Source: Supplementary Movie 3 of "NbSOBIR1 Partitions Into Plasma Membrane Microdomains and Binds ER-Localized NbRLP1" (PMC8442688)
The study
The authors transiently express fluorescently tagged NbSOBIR1, an adaptor for immune receptors at the plasma membrane, in N. benthamiana leaves. They use live confocal imaging to study its localisation and behaviour, with or without ParA1, an elicitin protein from the pathogen Phytophthora parasitica.

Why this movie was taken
It is the ParA1-treated time-lapse of leaves expressing NbSOBIR1-mCherry alone; Supplementary Movie 1 shows such leaves with no ParA1 treatment mentioned. Leaves were given 0.3 µM ParA1 in MES buffer and imaged after 30 min. The view is one greyscale panel, taken to be the mCherry signal, focused only on the periphery of a leaf epidermal cell (Zeiss LSM880 with Airyscan). The caption gives a 5 s interval and 16 min in total, but the file has 79 frames, so the time per frame is uncertain. No clock is printed; the red scale bar's label is hard to read.

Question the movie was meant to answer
After ParA1 treatment, how is NbSOBIR1-mCherry distributed at the cell periphery, and how, if at all, does that distribution change over time?

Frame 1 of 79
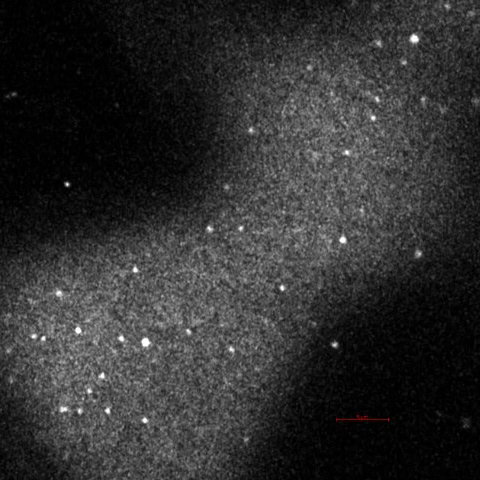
NbSOBIR1 is a receptor-like kinase spanning the plasma membrane of the leaf epidermal cell. In other work, SOBIR1 partners with receptor-like proteins that have no kinase domain of their own, including elicitin receptors. When ligand binds, the co-receptor BAK1 joins the complex and signalling starts inside the cell. Such receptors are also supplied by secretion and removed by endocytosis, so their surface level and vesicle traffic can both change during signalling. Here the cell has had ParA1 for at least 30 minutes, and the movie asks where NbSOBIR1-mCherry sits and whether that pattern shifts.

At this moment NbSOBIR1 is in two pools. Most of the lit area is a fine-grained, continuous haze, as expected for protein spread through plasma membrane seen face-on; the dark flanks are probably where the curved cell surface leaves the focal plane. About thirty compact puncta of varied brightness stand out from it, roughly half a micrometre across if the bar is 5 µm, loosely grouped in one part of the cell. They could be endosomes, trans-Golgi or secretory vesicles, or clusters within the membrane. Movement would help separate these, but one frame cannot, nor can it show that ParA1 produced them.

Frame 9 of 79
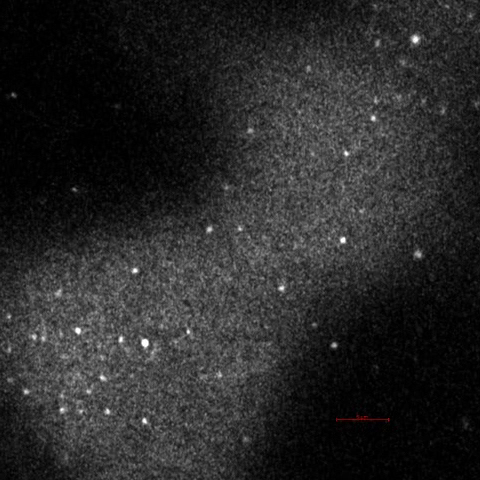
NbSOBIR1 remains in the same two pools, but its puncta now separate by behaviour. Most, including the brightest, hold position to within a fraction of a micrometre, so they are probably anchored at or just beneath the plasma membrane, as clusters or tethered vesicles. Free vesicles carried by streaming cytoplasm would be expected to travel much farther.

A minority are mobile. One punctum within the lit area probably wanders back and forth, then shifts and fades, ending about 2.5 µm from its start if the bar is 5 µm. Another, in the dark flank, stays put for most of the interval, then appears to move nearly 1 µm and dim. A few others appear briefly in the crowded region. This stop-and-go behaviour fits small endosomal or secretory carriers moving intermittently, though direction of traffic cannot be read. Fading could be movement out of focus, fusion or bleaching.

The membrane haze persists, perhaps slightly weaker, with no clear shift of receptor into puncta.

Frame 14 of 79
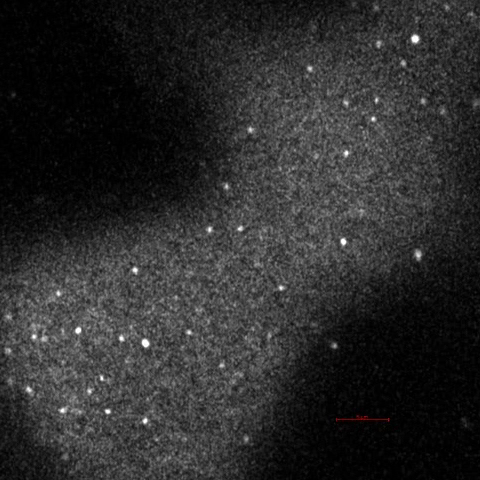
NbSOBIR1 keeps its two pools, but a small mobile fraction now shows longer-range traffic beside a largely anchored population. The clearest candidate is a punctum among the sparser group: it probably advances in one direction past a stationary neighbour, then jumps about 3 µm in one frame, covering some 5 µm overall if the bar is 5 µm. The neighbour stays behind, so the two apparently did not fuse lastingly. Slow progress followed by a jump fits an endosomal or secretory carrier moved by actin and myosin, as known for plant vesicles, though neither its identity nor its cargo's destination is visible.

In the dark flank another punctum shifts by about 2 µm, then is lost. Most others only jitter in place, including the brightest, supporting tethering near the membrane.

Several fixed puncta brighten together late in the interval, which suggests a slight focus change rather than receptor recruitment. The membrane haze persists, with no evident net internalisation.

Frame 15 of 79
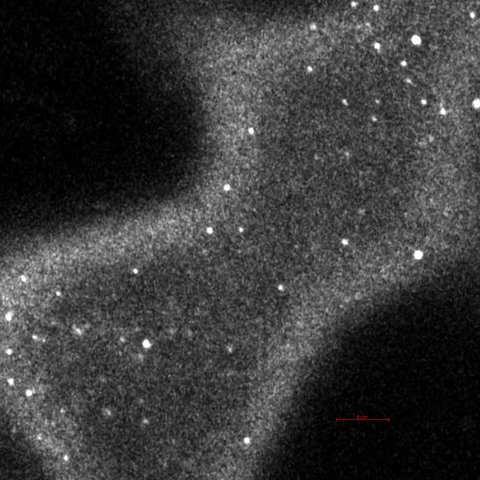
NbSOBIR1 has probably not redistributed here; the optical section has moved, most likely slightly deeper into the domed epidermal cell. Within one frame the membrane haze weakens over the cell's middle and strengthens as a broad band along its lobed margins, as expected when the plane leaves the top of the curved plasma membrane and cuts its sloping shoulders. Real receptor transport would be unlikely to do this so evenly along every edge.

The puncta follow the same rule. Many near the margins sharpen and brighten in place, while many central ones blur or vanish, so most apparently lie in a thin layer that follows the membrane. That supports cortical vesicles or membrane clusters over bodies free in deeper cytoplasm. The brightest central punctum stays strong, so it may be larger or sit a little deeper.

Newly visible puncta therefore cannot be counted as ParA1-induced, nor lost ones as fusion or degradation. The bar now appears to read 5 µm, supporting the earlier distances.

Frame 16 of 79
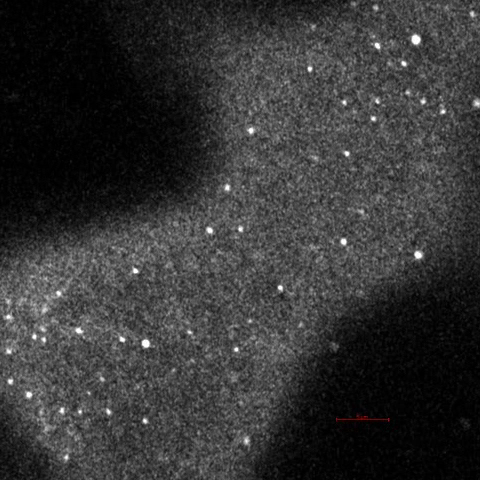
NbSOBIR1 has not redistributed; the optical section has moved part of the way back toward the cell's outer face. The membrane haze in the middle of the cell recovers almost to its level before the excursion, while the marginal bands fade by only about half and stay brighter than before. Receptor would be unlikely to leave and re-enter the central membrane within two frames, so this quick reversal strongly supports the focus explanation, with the plane now settled slightly deeper in the domed cell.

Many central puncta that had blurred sharpen at nearly the same positions, while several at the margins dim. They therefore persisted through the excursion, in keeping with vesicles or clusters held close to the curved membrane. Other marginal puncta remain visible that were out of focus before. The brightest central punctum stays strong in both planes, making large size or high receptor content a better explanation than the greater depth suggested earlier.

A little real movement may remain: one central punctum sits about 0.6 µm from its blurred predecessor, if they are the same body. Puncta that appear or reappear here are not evidence of new endocytosis after ParA1.

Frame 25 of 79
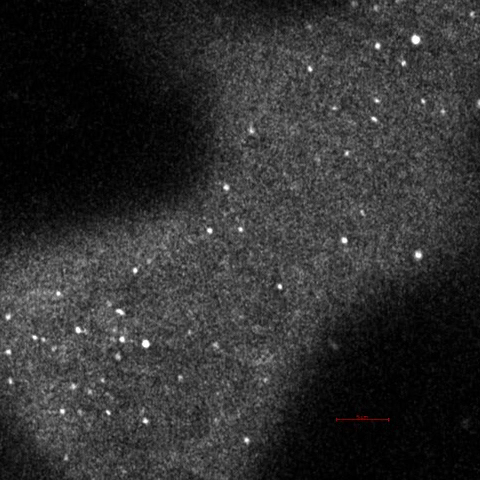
NbSOBIR1-bearing compartments keep a largely anchored population, while a mobile few pass through the cortex. The brightest central punctum and many of its neighbours return to almost the same positions. With the focal plane now fairly steady, this supports attachment near the membrane.

Early on, a bright body near the lower lobe's margin probably jumps just over 3 µm in one frame, then partly doubles back and dims. Among the fixed bodies of that lobe, another bright punctum appears late, pauses for a frame, then is probably the one found about 3.5 µm away beside the anchored group. Its elongated form there could be motion during the scan or two close vesicles, so it does not show fusion. A further punctum near the cell's edge creeps about 1.5 µm, then disappears.

In the upper lobe, the carrier that had jumped past its stationary neighbour stays parked for about nine frames, then creeps on by about 1 µm. A moving carrier can therefore be held for a while and released again, perhaps as it leaves and re-engages actin–myosin transport.

The membrane haze persists, slightly dimmer, possibly from bleaching. Arrivals and losses show local turnover, not clear net internalisation or a ParA1-specific response.

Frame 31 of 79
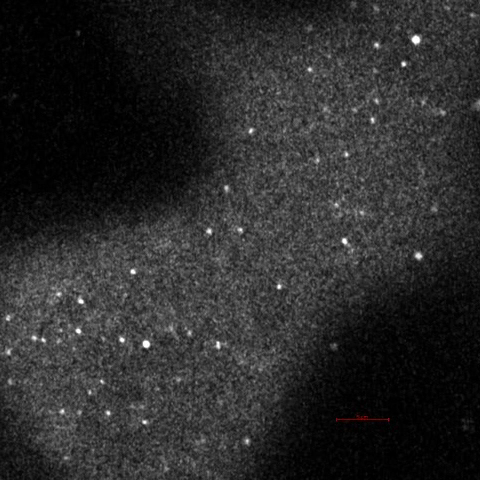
NbSOBIR1-bearing carriers keep moving through the cortex past a largely anchored population. The bright punctum that had just arrived beside the fixed group is probably a single carrier travelling on. It advances nearly 3 µm in one frame, lingers near the brightest fixed punctum, moves a further 2–3 µm over two frames, then probably makes a jump of about 4 µm and slows. The net path is nearly 10 µm, although a faint body already lay near the endpoint, so the last link is less certain. Its onward passage makes motion likelier than two close vesicles for its earlier elongation, and shows no lasting fusion with the bright neighbour.

Such runs and pauses suggest intermittent actin–myosin transport rather than simple diffusion, but neither actin nor organelle identity is visible. Another bright punctum appears in the same lobe and shifts about 1 µm, its origin unclear.

Most other puncta stay in place. The membrane haze weakens slightly without matching gain in puncta, which fits bleaching or focus change better than bulk internalisation.

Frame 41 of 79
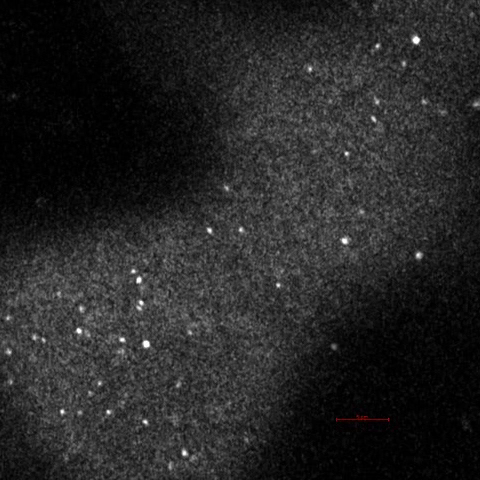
NbSOBIR1-bearing carriers keep arriving and leaving against the same anchored population. The carrier followed earlier creeps on for another 2–3 µm, probably turns back toward the middle of the cell by about 2 µm, and is then lost. A short row of puncta forms briefly near its last position, possibly carriers sharing a cytoskeletal track, though no track is visible.

In the lower lobe, a bright punctum makes successive steps of about 5 µm, passing close to a fixed one, then slows. It is probably one carrier, but the links are uncertain at this sampling. By the end, a bright body lies within 1 µm of another fixed punctum, with a close pair nearby. Each remains resolved, so this shows proximity rather than fusion.

Another punctum wanders within about 1.5 µm without escaping, as a loosely tethered vesicle might. The membrane haze dims again without brightening of the fixed puncta, giving no sign of net internalisation.

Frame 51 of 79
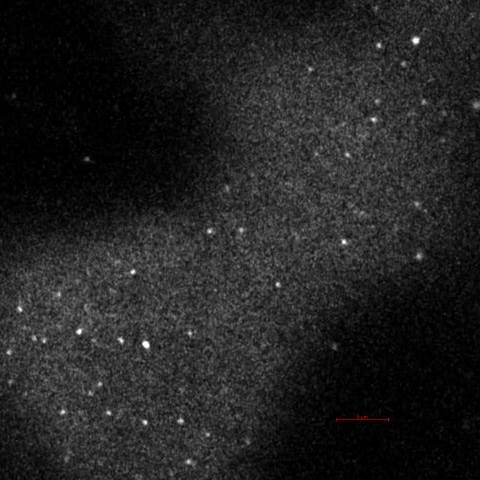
The transient row of NbSOBIR1 puncta in the lower lobe breaks up, leaving only its anchored member. The close pair below is lost first. The bright body beside the anchored punctum probably then crosses to its other side and retreats toward the cell margin in two roughly 2 µm steps, before pausing, fading and disappearing. A faint body already lay near that endpoint, so the last link is uncertain. The anchored punctum stays put, so the close approach ended without lasting fusion.

Two other bodies show that anchoring is neither fixed nor exclusive. At the edge of the same lobe, a punctum that had held one position throughout the previous interval shifts inward about 1.3 µm in stages over four frames and then holds its new place, as a vesicle or cluster changing tethers might. Near the base of the lobe, the fast carrier that had just slowed now stays within about 1 µm for the whole interval, so a carrier can apparently be captured at the cortex, perhaps by the cytoskeleton.

New bodies appear beyond the fixed group and in the dark flank, their origins unclear. Most other puncta keep their places, though some dim slightly. The membrane haze dims only slowly, so carriers turn over locally without visible net internalisation.

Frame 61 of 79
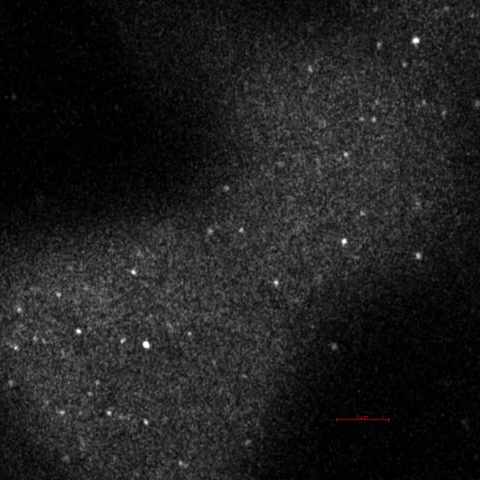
NbSOBIR1 carriers keep making brief visits to an anchored population, with little lasting effect on it. In the upper lobe, a bright, slightly elongated punctum appears suddenly, is probably the one found 3 µm farther on in the next frame, moves nearly 1 µm more in the frame after, and is then gone. Each position lies farther along the same general course, so once in view it most likely ran along the cortex and slowed. Its abrupt entry could be arrival from deeper cytoplasm or a fast cortical run between images. A faint body earlier lay near its later positions, so the link is not certain.

In the lower lobe, two anchored puncta each briefly gain a close companion, which is then lost. The anchored bodies remain without sustained brightening, so these contacts do not show fusion or cargo delivery. Near the bottom of this lobe, the captured carrier probably still wanders within 2–3 µm, a looser hold than before.

Several puncta disappear or dim while the haze weakens slightly, as bleaching or slight defocus could produce. Nothing indicates net internalisation or a progressive response to ParA1.

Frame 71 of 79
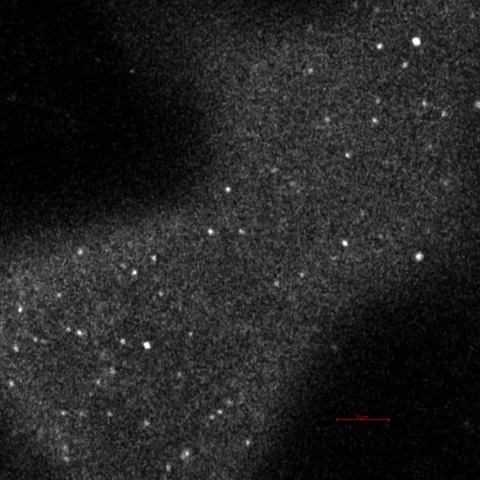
NbSOBIR1 carriers still pass through the cortex, and at least one is now seen to travel in and stop there. A bright punctum in the lower lobe's upper half probably takes successive steps of about 2.2, 1.6 and 1 µm along one course, passing above an anchored punctum, and then holds a spot about 2.3 µm from it to the end of the interval. This slowing and stopping over nearly 5 µm fits a vesicle leaving active transport and being tethered, though it has been held for only four frames. Deeper in the lobe, another anchored punctum gains a companion that also approaches over a few frames, probably shifts around it and stays about 1 µm away. The two remain resolved, so fusion is not shown. Two other mobile puncta, one in each lobe, move roughly 1–2 µm and are lost. A short row of three forms near the base, possibly along a shared track.

Late on, the lit membrane broadens within one frame at the cell's edges while marginal puncta sharpen in place and some central ones dim. This fits a smaller repeat of the earlier focus shift into the domed cell, so the brighter puncta are not evidence of receptor recruitment or a delayed ParA1 response.

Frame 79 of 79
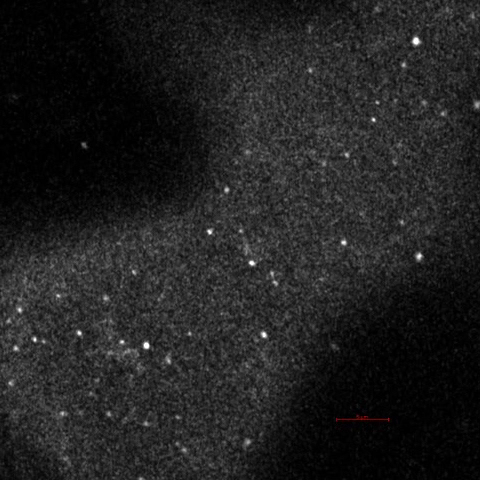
NbSOBIR1 ends the movie as it began, with a membrane haze, an anchored population of puncta and a few fast carriers. Between the lobes a bright punctum appears suddenly, then is probably the one found about 2.6 µm farther on one frame later, with a faint trail behind it. Another bright punctum enters the same frame near the lower lobe's margin. Either could be the continuing carrier, so the link is uncertain. A body in the dark flank also shifts nearly 2 µm.

Anchoring is not permanent: a long-held, still bright punctum in the upper lobe is lost within one frame while its neighbours stay, through departure or membrane fusion. The punctum that had travelled in and stopped in the lower lobe is also lost after about nine frames, so its tethering was temporary. A patchy signal beside the brightest fixed punctum there may be internal membrane entering the focal plane.

Across the movie, carriers turn over without clear net internalisation, and the central haze loses nearly half its brightness, probably mainly by bleaching. The companion cell with no ParA1 treatment mentioned differs in having far fewer puncta, most of them moving. The anchored population could therefore reflect ParA1, but one cell of each, perhaps differing in expression or focal depth, cannot establish that.

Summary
NbSOBIR1 is a plasma-membrane receptor-like kinase that, in other work, partners kinase-lacking receptor-like proteins and, with the tomato receptor Cf-4, is part of a complex taken up by endocytosis (PMC6637861). Here NbSOBIR1-mCherry occupies a continuous membrane haze and roughly 30–40 puncta from frame 1, at least 30 min after ParA1. The 79 frames span about 6.5 min at 5 s per frame, or 16 min at about 12 s.

Most puncta stay nearly in place, probably as clusters or tethered vesicles at the cortex: about three quarters still have a punctum at the same spot ten frames later, and the brightest in each lobe last from frame 1 to 79. A mobile minority runs, pauses and vanishes, as carriers driven by actin and myosin might; one probably covers nearly 10 µm over frames 25–31. Carriers pass close to fixed puncta through frames 31–61 without demonstrable fusion. Frame 15 is a focus excursion that only partly reverses at frame 16 and relaxes by about frame 32; a smaller step follows at frame 69. The central haze loses about 45% of its brightness, most likely by bleaching, since the untreated movie dims similarly, and the puncta show no matching gain in number or brightness.

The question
The movie answers this partly. After ParA1, NbSOBIR1-mCherry is spread across the peripheral membrane and concentrated in discrete puncta, clearly so in frames 1, 31, 51 and 79. The overall pattern holds while individual puncta move, appear and disappear (frames 25–51 and 71–79). I saw no clear progressive clustering or net internalisation; the abrupt changes at frames 15 and 69 are best read as focus. Bleaching, focus shifts and clipping of the brightest puncta could hide modest changes.

Supplementary Movie 1, with no ParA1 mentioned, gives a comparison. Its cell has the same haze but typically about 7 puncta against about 41 here, counted the same way in a similar lit area, and only about 12% of positions are still occupied five frames later against about 77%. So mobile carriers do not need ParA1, while the many anchored puncta could be linked to it. The ParA1-treated cell co-expressing NbRLP1-GFP is intermediate (about 32 puncta, 31%). With one cell per movie, and expression, focal depth and true frame interval unmatched, this is an association, not proof. Recording also began after at least 30 min, so no onset is seen.

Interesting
First, anchored and mobile puncta coexist but can interchange. A carrier parks for about nine frames in the upper lobe and then moves on (frames 13–26); a long-held edge punctum shifts 1.3 µm and is held again (frames 41–45); another carrier slows over nearly 5 µm, stops for about nine frames and is lost (frames 65–77). This could mean reversible tethering sites, perhaps at ER–plasma membrane contacts, where plant endocytosis has been proposed to occur (PMC6355705). I am confident of the behaviour, not the cause. Co-imaging endosome, trans-Golgi and ER-contact markers, with latrunculin B to disrupt actin, would test it.

Second, carriers repeatedly pass or pause near fixed puncta (frames 31–61). This could be brief cargo exchange, shared tracks or chance. My confidence in any function is low. Faster two-colour imaging with an actin marker, compared with randomised positions, would help; photoconvertible NbSOBIR1 could reveal transfer.

Third, one punctum between the lobes creeps about 1 µm relative to its neighbours across frames 1–79, steadily and against their slight common drift. It could be a loosely tethered compartment or a cluster moving within the membrane. I am fairly confident of the movement, which can be followed in every frame, but not of the cause. Drift-corrected tracking with TIRF or variable-angle imaging would test this.

